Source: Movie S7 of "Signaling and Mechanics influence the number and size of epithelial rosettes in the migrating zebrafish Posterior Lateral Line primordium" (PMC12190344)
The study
The authors image the posterior lateral line primordium, a group of about 140 cells migrating under the skin of the zebrafish embryo towards the tail. Cells in it apically constrict and form epithelial rosettes (protoneuromasts). They perturb migration, follow the rosettes and build computer models.

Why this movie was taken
It is the drug experiment. The embryo is in 20 μM PP1, a Src kinase inhibitor; imaging began within 10 min of adding it. Top: cell membranes (cldnb:lyn-egfp), coloured by intensity (warm = bright) to make apical constrictions visible. Bottom: particle image velocimetry (PIV) map over the nuclei (cxcr4b:h2a-mcherry); warm = higher velocity in the direction of migration, blue = low. The exact transgenic combination is not stated for this movie. The leading end is on the right. Spinning-disk confocal, 5 min intervals; printed clock 00:00 to 07:40 (h:min). The stage was moved by hand and images stitched, so black areas are not imaged. Scale bar length not stated.

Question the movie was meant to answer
During PP1 treatment, how do cell velocities along the primordium, its shape and its apical constrictions behave over time?

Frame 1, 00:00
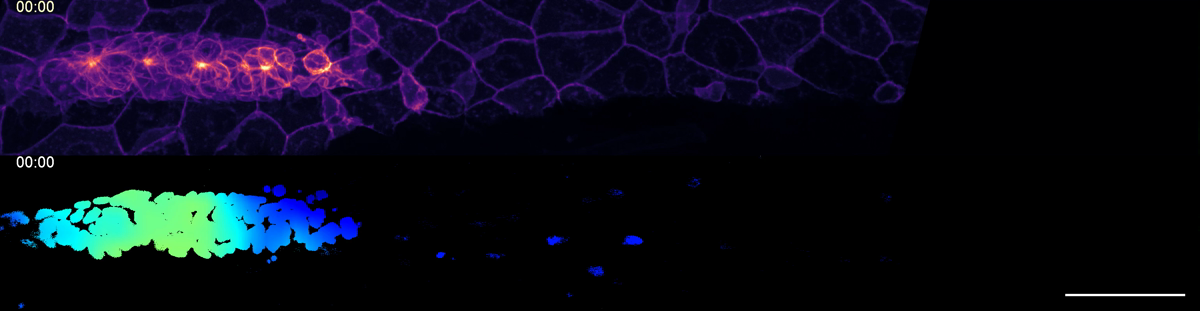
The posterior lateral line primordium is a cohesive group of about 140 cells crawling beneath the skin toward the tail, shown here by its membranes and nuclei. The large polygonal cells around and ahead of it are skin. From other work, the primordium follows Cxcl12a through Cxcr4b, shaping its own gradient with a scavenging receptor at the rear. Leading cells are more mesenchymal, while FGF signalling behind them drives apical constriction, which gathers cells into rosettes that are later deposited as neuromasts. Src family kinases regulate protrusion and the turnover of integrin and cadherin adhesions, so PP1 tests how traction and rosette architecture depend on each other, though it also hits some other kinases.

The primordium is still elongated and already patterned: four compact bright membrane foci along its midline mark apical constrictions. A large, evenly outlined round cell just behind the leaders has probably rounded up for mitosis, so its bright ring is not a constriction. Motion is uneven. Middle cells advance fastest and trailing cells somewhat slower, but the leading cells barely move, so the middle should be pushing into the front. Because imaging began within 10 min of PP1, this is probably an early drug effect on leader traction, but without a pre-drug frame, normal fluctuation or an edge effect in the PIV remains possible.

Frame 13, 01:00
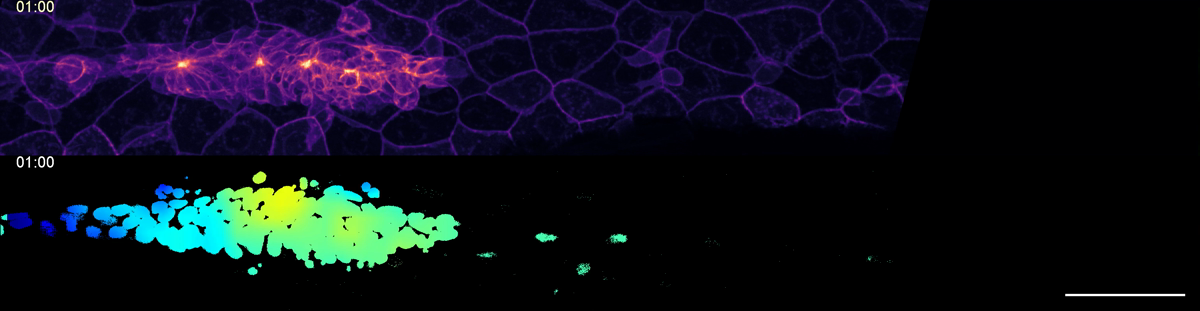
The primordium keeps migrating under PP1, and its leaders recover from their initial stall. For about the first half hour the front crept along while the constricted cells behind caught up with it. The front then sped up and outran them, ending the hour tapered, and speed is now fairly even from middle to front. This weakens my suggestion of an early loss of leader traction: a lasting loss would not reverse so soon. Leaders probably still grip and pull, in uneven bursts. The fast patch shifts between middle and front, as expected of cells coupled by adhesion but not moving in step; edge velocities need care, because the map gives scattered nuclei ahead the front's values although they stay put.

The round cell behind the leaders divided within 5 min, leaving two round daughters that soon merged into the crowd, so division continues in the drug. Three compact apical foci travel with the group. The fourth, in the front rosette, was compact until about 00:40 and has since been drawn out into a dim strand as the leaders sped up, so its constriction has loosened at least for now. The rearmost focus has fallen behind its neighbour, and slow trailing cells string out into a thin tail. That could be ordinary deposition or early drug-induced weakening of rear cohesion.

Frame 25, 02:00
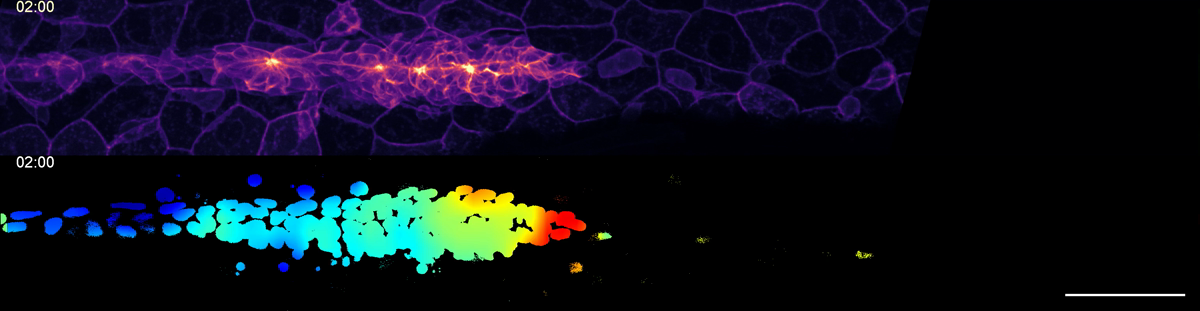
The primordium stretches under PP1 because its rear slows while its front keeps travelling. The tip and the three forward apical foci advance at nearly the same rate, about one scale-bar length in the hour, but the rearmost focus covers only about three-quarters of that. A waist now opens between this trailing rosette and the body. Behind it, slow cells spread into a thin chain that resembles future interneuromast cells. The trailing rosette keeps its compact focus as it lags, which favours ordinary deposition over general loss of cohesion, though weaker drug-treated adhesions could still contribute.

Apical constriction is clearly not collapsing: the frontmost focus, drawn out earlier, has condensed into a bright point, probably as this rosette matures. PP1 has therefore not visibly blocked actomyosin constriction so far. The fast zone keeps shifting, and the final surge at the tip is one reading at an error-prone edge; the tip's steady progress still argues for working leader traction.

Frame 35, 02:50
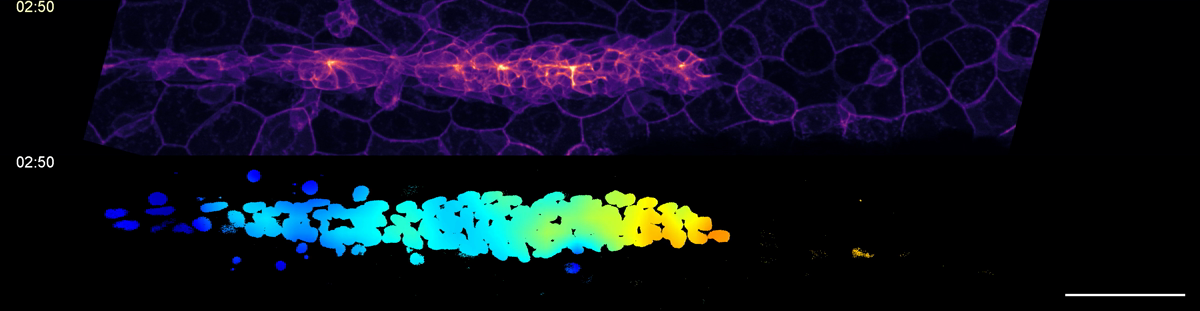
The primordium is now being drawn out from the front, with every region moving faster than the one behind it. The tip gains more than a full scale-bar length in 50 min, quicker than in the previous hour and fastest in the first 15 min. The frontmost established focus covers about three-quarters of that distance, the two foci behind it somewhat less and the trailing rosette under half. This supports the tip surge I treated cautiously, and it fits leaders pulling through cadherin-linked followers. The rear may drag because PP1 slows adhesion turnover, though normal deposition would also hold it back.

Strain is greatest ahead of the front rosette, where the distance to the tip grows by about a third of a scale bar; smaller extensions open between that rosette and its neighbour and behind the body, where the trailing rosette lags. The front rosette's focus stays a single bright point through the fastest pulling and only branches toward the end, so stretch alone does not pull it apart. From about 02:20 the membranes near the tip converge on a small bright focus that travels with the leaders; it could be a new constriction or just crowded leader membranes. Between these two foci a cell rounds up and divides at about 02:25, so proliferation continues. The other foci persist.

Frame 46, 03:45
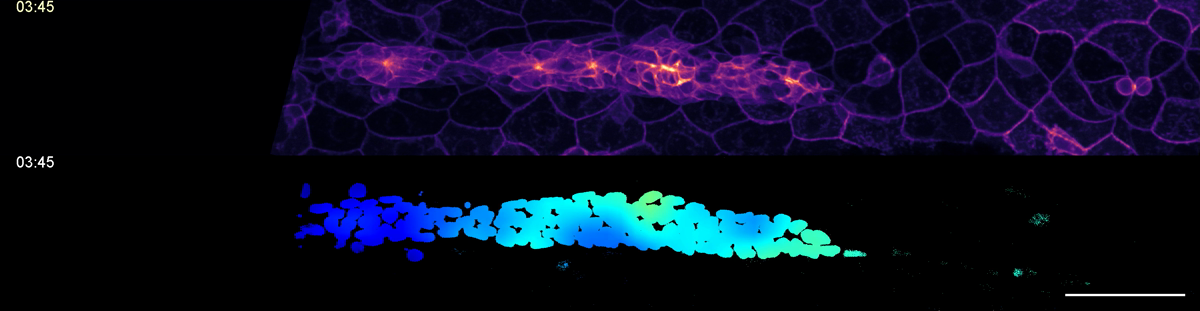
The primordium keeps lengthening, now mostly at its rear, but loses speed as its trailing rosette slows further. That rosette covers about half a scale-bar length, mostly in the first half hour, against roughly two-thirds to four-fifths for the middle foci and nearly a full length at the tip. It keeps a compact apical focus while its link to the body thins to a neck, which strengthens the case for deposition, though drug-weakened adhesion could still contribute. The fast zone peaks around the front rosette at 03:00, then fades unevenly, so the earlier front surge was a burst. Traction may be weakening, but this is within the fluctuations seen so far.

The focus near the tip persists and travels with the leaders, favouring a new constriction over transient crowding. It moves away from the front rosette only slightly, so the strong stretch there has eased although the tissue stays narrow; the widest new gap is the one behind the body, which grows by about a fifth of a scale bar. The front rosette's focus gathered to a star around 03:10 and then spread into several bright spots, so its constriction appears to fluctuate rather than steadily loosen.

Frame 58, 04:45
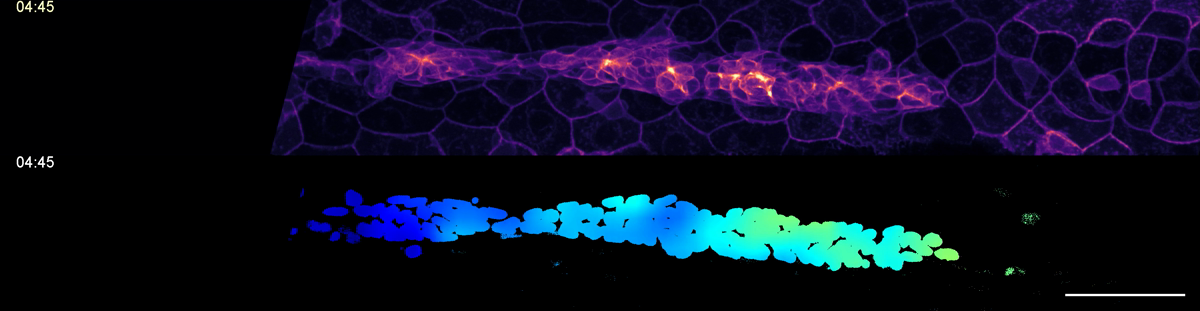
PP1 has not stopped the leaders: they still cover about a scale-bar length in the hour, so traction is not clearly weakening as I suggested. Velocity spikes at the tip at 03:55 and 04:35 are brief and edge-prone. The middle foci manage about 0.6, the front rosette 0.7 and the trailing rosette only 0.3, so the group keeps stretching. The trailing rosette slows further without stopping, its chain of linking cells lengthens, and its focus is now broader, perhaps because it is relaxing.

A notch now opens behind the front rosette, where the rosette behind has slowed while cells ahead move faster. That pattern suggests uneven pull through adhesions, perhaps drug-altered, but a second deposition could be starting.

The front rosette's focus gathers to a point around 04:05–04:15 and spreads again, supporting fluctuating constriction. A new small focus emerges between it and the tip focus, probably a nascent rosette, so apical constriction can apparently still begin under the drug.

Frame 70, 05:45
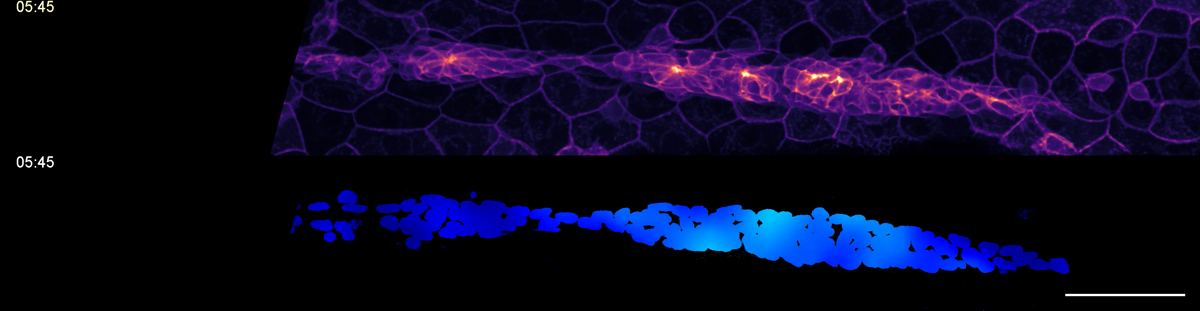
The leaders surge and then stall. The tip covers roughly two-thirds of a scale-bar length by 05:15 but only about a quarter in the next half hour. Its nuclei string out nearly single file as the front thins, and the bright membranes near the tip, which I read as a new constriction, are drawn into a streak, so that constriction is either stretched or was never a true rosette centre. The middle and front foci keep a steadier pace of about 0.6 over the hour, so by 05:45 the middle is the fastest region and the tip the slowest. Leaders probably overextended and lost traction or were held back by followers; a growing PP1 effect is possible, but they have recovered from stalls before.

The trailing rosette moves only about a quarter length, and its linking chain lengthens. Its focus is star-like again, arguing against the relaxation I suggested. The notch behind the front rosette stops widening, weakening the case for a second deposition. The front rosette's constriction stays split into several spots.

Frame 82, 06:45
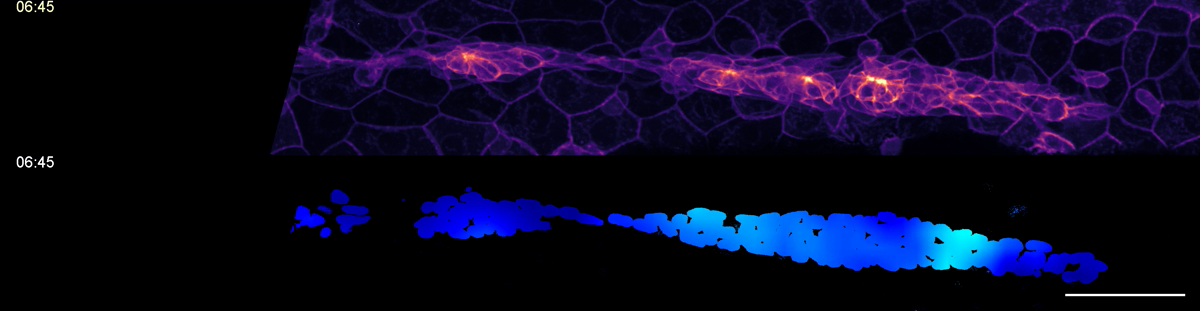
The followers now outpace the leaders, so the main body stops lengthening. The tip stalls or slips back slightly until about 05:55, then creeps forward to gain only a third of a scale-bar length over the hour, against 0.4–0.5 for the middle and front foci. Cells from the front rosette forward quicken around 05:50–05:55, the whole front slows again by 06:10, and the leaders then move faster at 06:15–06:30. Followers may be relieving the stall from behind, but the dip between the two episodes means renewed leader traction explains it equally well. By 06:45 the tip is slow again while cells just behind it surge. The whole body is slower than in the previous hour, making a cumulative PP1 effect on traction more plausible, though not proven.

The front rosette's scattered spots regather into a bright, compact focus, perhaps because tension from the leaders has eased. No distinct focus re-forms near the tip, weakening my earlier reading of a new rosette there.

The trailing rosette barely advances (about 0.15). Nuclei clear behind it and thin to near single file ahead, while membrane strands still link it to the body, which fits deposition.

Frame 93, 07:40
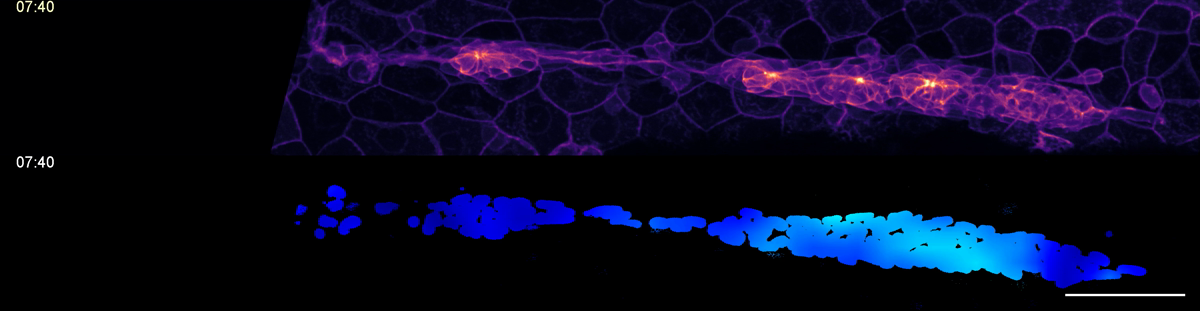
The body neither lengthens nor clearly shortens now: followers keep pace with or press into slower leaders, and the front widens a little. Its three foci each advance about 0.4 of a scale-bar length, the tip about a third and the trailing rosette only 0.1. Motion peaks around and just ahead of the front rosette at 07:05–07:20 while most leaders stay slow. Behind the tip, drawn-out cells become rounder and more crowded, consistent with compression from behind, while one or two leader cells reach ahead of this blunt front on a thin process. A small focus condenses midway between the front rosette and the tip around 06:55–07:10 but disperses by about 07:20, so no lasting rosette centre forms there.

The front rosette's focus divides into two or three adjoining spots around 07:05 and is compact again by 07:40, so constriction still fluctuates without being lost. All four established foci survive to the end, arguing against PP1 abolishing apical constriction. Slower late migration fits reduced Src-dependent traction, though within this one embryo it could have other causes.

Linking cells briefly surge forward, leaving gaps between nuclei while membrane strands persist. With the trailing rosette nearly stationary and compact, deposition is now the best reading.

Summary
The primordium migrates as a coupled group: leaders appear to pull on followers through cell adhesions while constricted cells hold rosettes together. Under PP1, it first recovered from a leader stall (00:00–01:00) and moved as one body until about 02:00, except that its rear rosette began to lag. From 02:00 to 05:15 the leaders kept advancing, about 1.2 scale-bar lengths per hour, while cells behind slowed, so the group stretched and narrowed, first ahead of the front rosette. Its rear rosette slowed almost to a halt, joined to the body by a thinning chain of cells, which is best read as deposition; untreated companion movies show the same. From about 05:15 the leaders stalled; followers caught up, stretching stopped, and by 07:40 the front was more crowded. Four apical foci persisted throughout, although the front rosette's repeatedly spread and regathered, and cells still divided. From other work, other Src inhibitors also disrupt primordium migration, partly rescued for two of them by extra Src (PMC4457032), so late slowing is plausibly a drug effect, but established rosettes evidently tolerated the treatment.

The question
Velocity climbs during the first hour, is highest from about 01:00 to 03:00 (at the tip, 02:00–02:50), then falls unevenly. Middle foci slow progressively after 02:00, from about one scale-bar length per hour to 0.4; the tip slows mainly after 05:15, to about a third (compare 02:00, 03:45, 05:45 and 07:40). Shape changes accordingly: from 02:00 to 05:45 the body ahead of the departing rosette nearly doubles in length and thins, loses a little length around 05:55, then holds, while the rear rosette separates. Established constrictions persist, but the front one fluctuates (drawn out at 01:00, split at 05:45, compact at 02:10 and 07:40), and small foci near the front do not last. Whether PP1 causes this is only partly answered: it is one embryo without a pre-drug period or washout, and edge velocities are unreliable. In companion movies, a wildtype front covers about 1.4 of its scale bars per hour for 3 h 20 min, and a control-morpholino front about 1.15 for 7 h, neither with a comparable late collapse. This supports a drug effect if the bars match. The wildtype group also lengthens, but less.

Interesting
First, the front rosette's constriction splits while the body is longest and regathers as the leaders slow (04:30–06:45), suggesting that tension opposes apical actomyosin. Yet it stayed compact during the fastest stretching (02:00–02:40), and its spread does not follow the stretching rate. Confidence is low. Laser-cutting the leaders while imaging myosin would test whether release makes it gather.

Second, no lasting focus forms ahead of the front rosette: one near the tip held from about 02:20 to 05:00 before becoming a streak, and fainter ones around 04:45 and 07:00 faded. The untreated wildtype adds a clear focus ahead of its front rosette within 3 h 20 min. PP1 may block rosette maturation through stretching or altered FGF signalling, or the foci may have been crowded membrane. Confidence is low to moderate. Apical markers such as ZO-1, an FGF reporter and vehicle controls would separate these.

Third, slowing reaches the middle before the leaders, and late motion is often fastest behind the tip. Followers may generate their own traction and push, rather than being passively towed; in other work, rosette-forming cells extend directed lamellipodia too (PMC7688310). Confidence is low to moderate, since PIV does not measure force. Inhibiting Src only in leaders or followers using mosaic embryos, with basal protrusion imaging, would test this.

